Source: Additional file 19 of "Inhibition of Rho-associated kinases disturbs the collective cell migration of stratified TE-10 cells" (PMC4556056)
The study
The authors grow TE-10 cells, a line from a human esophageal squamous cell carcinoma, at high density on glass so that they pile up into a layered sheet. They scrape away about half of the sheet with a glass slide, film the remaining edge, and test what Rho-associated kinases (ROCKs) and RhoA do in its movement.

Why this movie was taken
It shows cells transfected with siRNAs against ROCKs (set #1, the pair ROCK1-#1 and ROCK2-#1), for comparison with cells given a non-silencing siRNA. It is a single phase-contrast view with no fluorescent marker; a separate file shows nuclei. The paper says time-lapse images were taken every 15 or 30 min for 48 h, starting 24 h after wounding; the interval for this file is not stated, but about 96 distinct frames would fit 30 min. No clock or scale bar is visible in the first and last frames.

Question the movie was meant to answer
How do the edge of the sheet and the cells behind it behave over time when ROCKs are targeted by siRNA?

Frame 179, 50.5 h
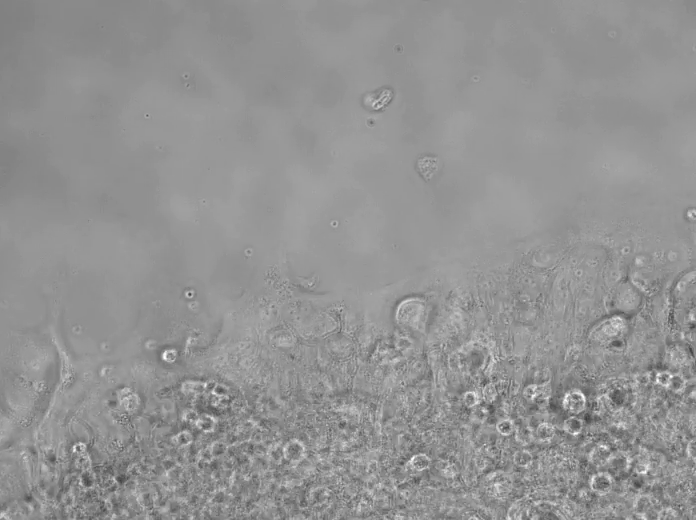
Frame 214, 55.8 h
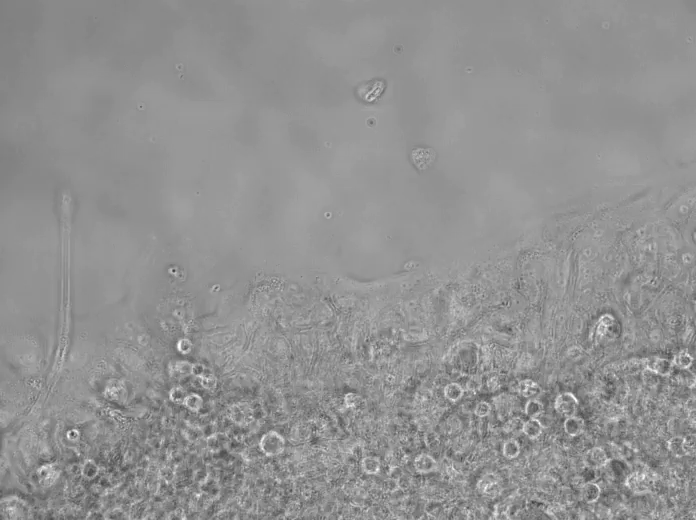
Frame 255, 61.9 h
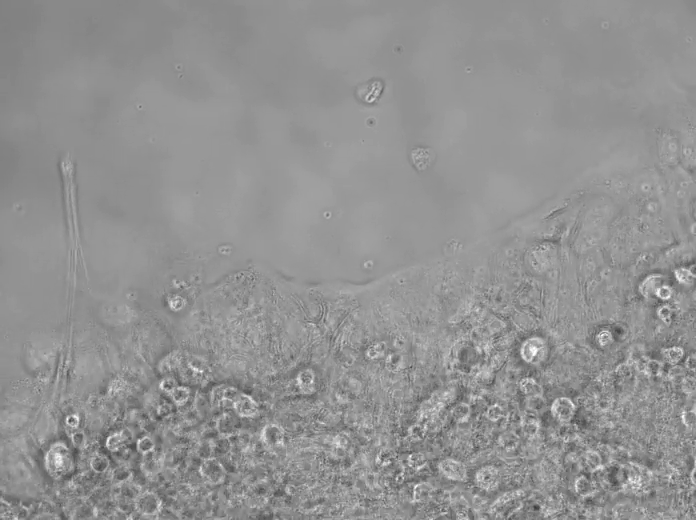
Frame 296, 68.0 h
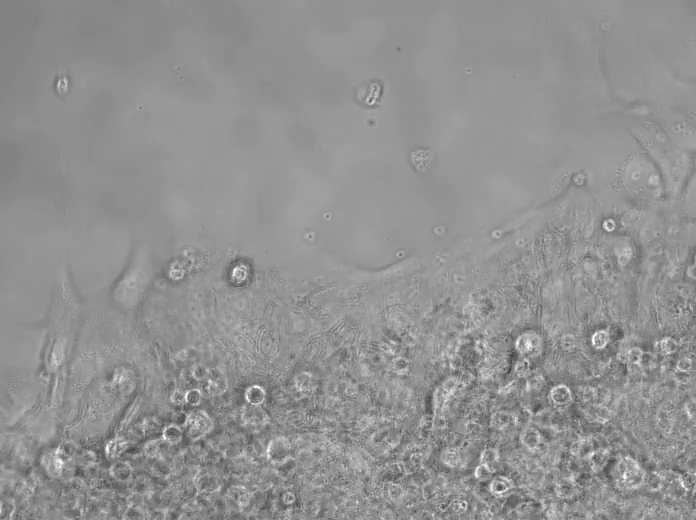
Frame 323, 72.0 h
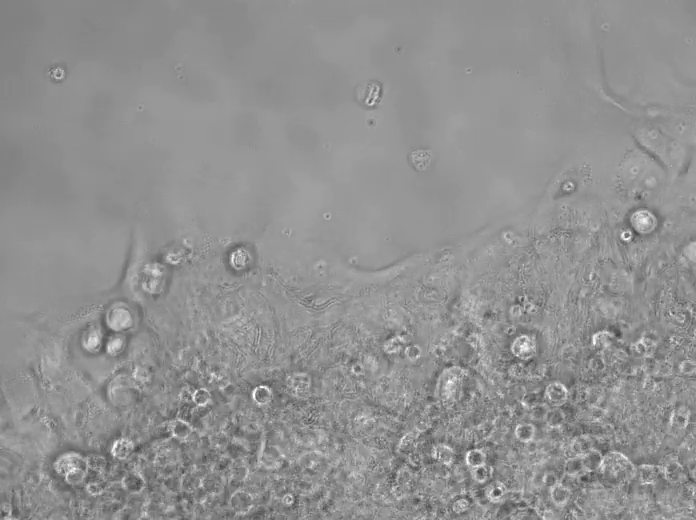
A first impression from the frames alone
The front of a cell outruns its base, breaks off and seems to keep moving as a body without nuclear label. Seen: the process straightens and lengthens greatly by 52.8-54.1 h, regrows after about 58 h, forms a bulb at its tip, and its shaft thins to a thread at 66.5-68.0 h. By 69.2 h only a small round body remains ahead, and it stops. The notes report no nuclear signal in it in the companion movie. Known: weak ROCK-myosin contraction impairs rear retraction. Inference: the front protruded and crawled with little pull from the body until the shaft failed, leaving a cytoplast. The late gain while the shaft was a thread suggests front motility that does not need the body. Loss of directed movement after separation would show how long such a fragment lasts.

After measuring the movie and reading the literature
Long cell arm thins, breaks and leaves a stub
In one sheet of cancer cells treated to lower ROCK, one very long cell arm thinned until only its tip remained, a small body without nuclear label that slid ahead while a faint thread was still visible and stopped before the thread was gone.

What cannot be tested comes first. These files cannot show that low ROCK caused the event, because there is one event in one ROCK-siRNA field, no replicate and no rescue. They cannot separate crawling from recoil, because frames are about half an hour apart and there is no membrane or actin label.

What is seen is clear. A cell at the edge of a wounded sheet must pull its rear along after its front. Here one process from the left margin extends by about 54-55 h, shortens until about 59 h and regrows. Overlays show that it is forked while regrowing. Its right leg, which reaches a neighbouring nucleated cell, is lost at about 64 h. The remaining shaft thins and the tip condenses into a bulb that slows. Between 66.9 and 67.4 h the shaft signal collapses. Over that and the next two frames the bulb moves 36 pixels, then rounds and stays put. Debris nearby is static and the bulb stays sharp, so drift and focus are excluded.

The bulb has no H2B-GFP above background, whereas front nuclei in the same field at f299 read at least 22 grey levels higher. The cells are a clone selected for H2B-GFP, so a cytoplast is the likeliest identity.

Several measurements go against the bolder reading. A faint thread stays just above the null's 95th percentile throughout the advance and until about 69.5 h. After it is undetectable, directed advance is seen in 0 of 5 frames. The surge starts as the shaft fails, as release of tension would produce. In favour of some activity, it lasts three frames and is about as fast as the earlier attached regrowth. Onward crawling without the body is thus possible but unproven.

Elsewhere there are 0 full repeats in four sampled phase-contrast movies: none in control siRNA, Y27632 or RhoA siRNA, and one partial parallel in HA1077, where shaft and rear vanish and an immobile remnant stays. That remnant may reflect cell death.

The source text and Figs 3, 5 and Additional file 18 show elongated, separated front cells but report no severed process. The nearest paper opened shows dendritic cells with faulty RhoA-controlled retraction tearing into migratory cytoplasts; myosin-II-deficient amoebae can also be torn by traction. What is left as new is one example in a carcinoma sheet. Counting fragments across replicate control and ROCK fields, with membrane and actin labels and minute-scale frames, would decide the rest.

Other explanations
(a) Debris carried on the shaft: the bulb forms from the tip and stays continuous with it for hours. About 5%.
(b) A small whole cell with dim or unlabelled nucleus: cells come from a clone selected for high H2B-GFP and front nuclei are visible, but I did not count the labelled fraction or compare body size with cells. About 10%.
(c) Process pulled towards its tip along a residual tether without full severance during the advance: the thread exceeds the null 95th percentile through f306. This cannot be excluded for the whole advance and concerns the motion more than the final fragment.
(d) Passive recoil of a front-anchored fragment: fits the onset at shaft failure; three frames is slow for purely elastic recoil. About 40% as main driver.
(e) Happens whatever the ROCK level: 0 in one sampled control movie is too little to judge. About 45%.
(f) Drift, focus or splice artefact: excluded by static debris, a sharp body and the duplicate-frame check.

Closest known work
Nearest, opened in passages: PMC7265309. Dendritic cells lacking microtubules or the RhoA exchange factor Lfc fail to retract competing protrusions and rupture into motile pieces; more than 25% of Lfc-null cells auto-fragment into migratory cytoplasts; Y27632 alone causes entanglement. Same: forked protrusion, failed retraction, cytoplast. Differs: amoeboid leukocytes in confinement; their pieces keep migrating, ours stops.
PMC2645504, opened in passages: cites and models traction-driven fission of Dictyostelium lacking myosin II. Same principle, other organism.
Abstract openings only: PMC12341899 (locomotion of enucleated cells), PMC11042361 (nucleus-free fragments shed by tumour cells in narrow channels), PMC4467435 (ROCK inhibition and microtubule protrusions in detached breast cancer cells).
Source paper PMC4556056 opened.
Left as new: only the setting, one example at the edge of a ROCK-siRNA carcinoma sheet on glass.

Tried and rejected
Threshold tip tracker: locked onto a static background streak; replaced by a kymograph and local centroid.
GFP empty-field comparison: its window read higher (2.83) than the process path (0.99), so it is not a clean null, probably because it caught the margin; front nuclei served as positive control.
Dividing cell as owner of the process: tip reversal coincides with that cell's anaphase (f234), but the shaft has its own base to the lower left. Ownership unproven, dropped.
Reading that the body moved after complete separation: rejected as unproven, 0 of 5 frames after the thread was undetectable.
Micrometre values: no pixel size given, so none stated.

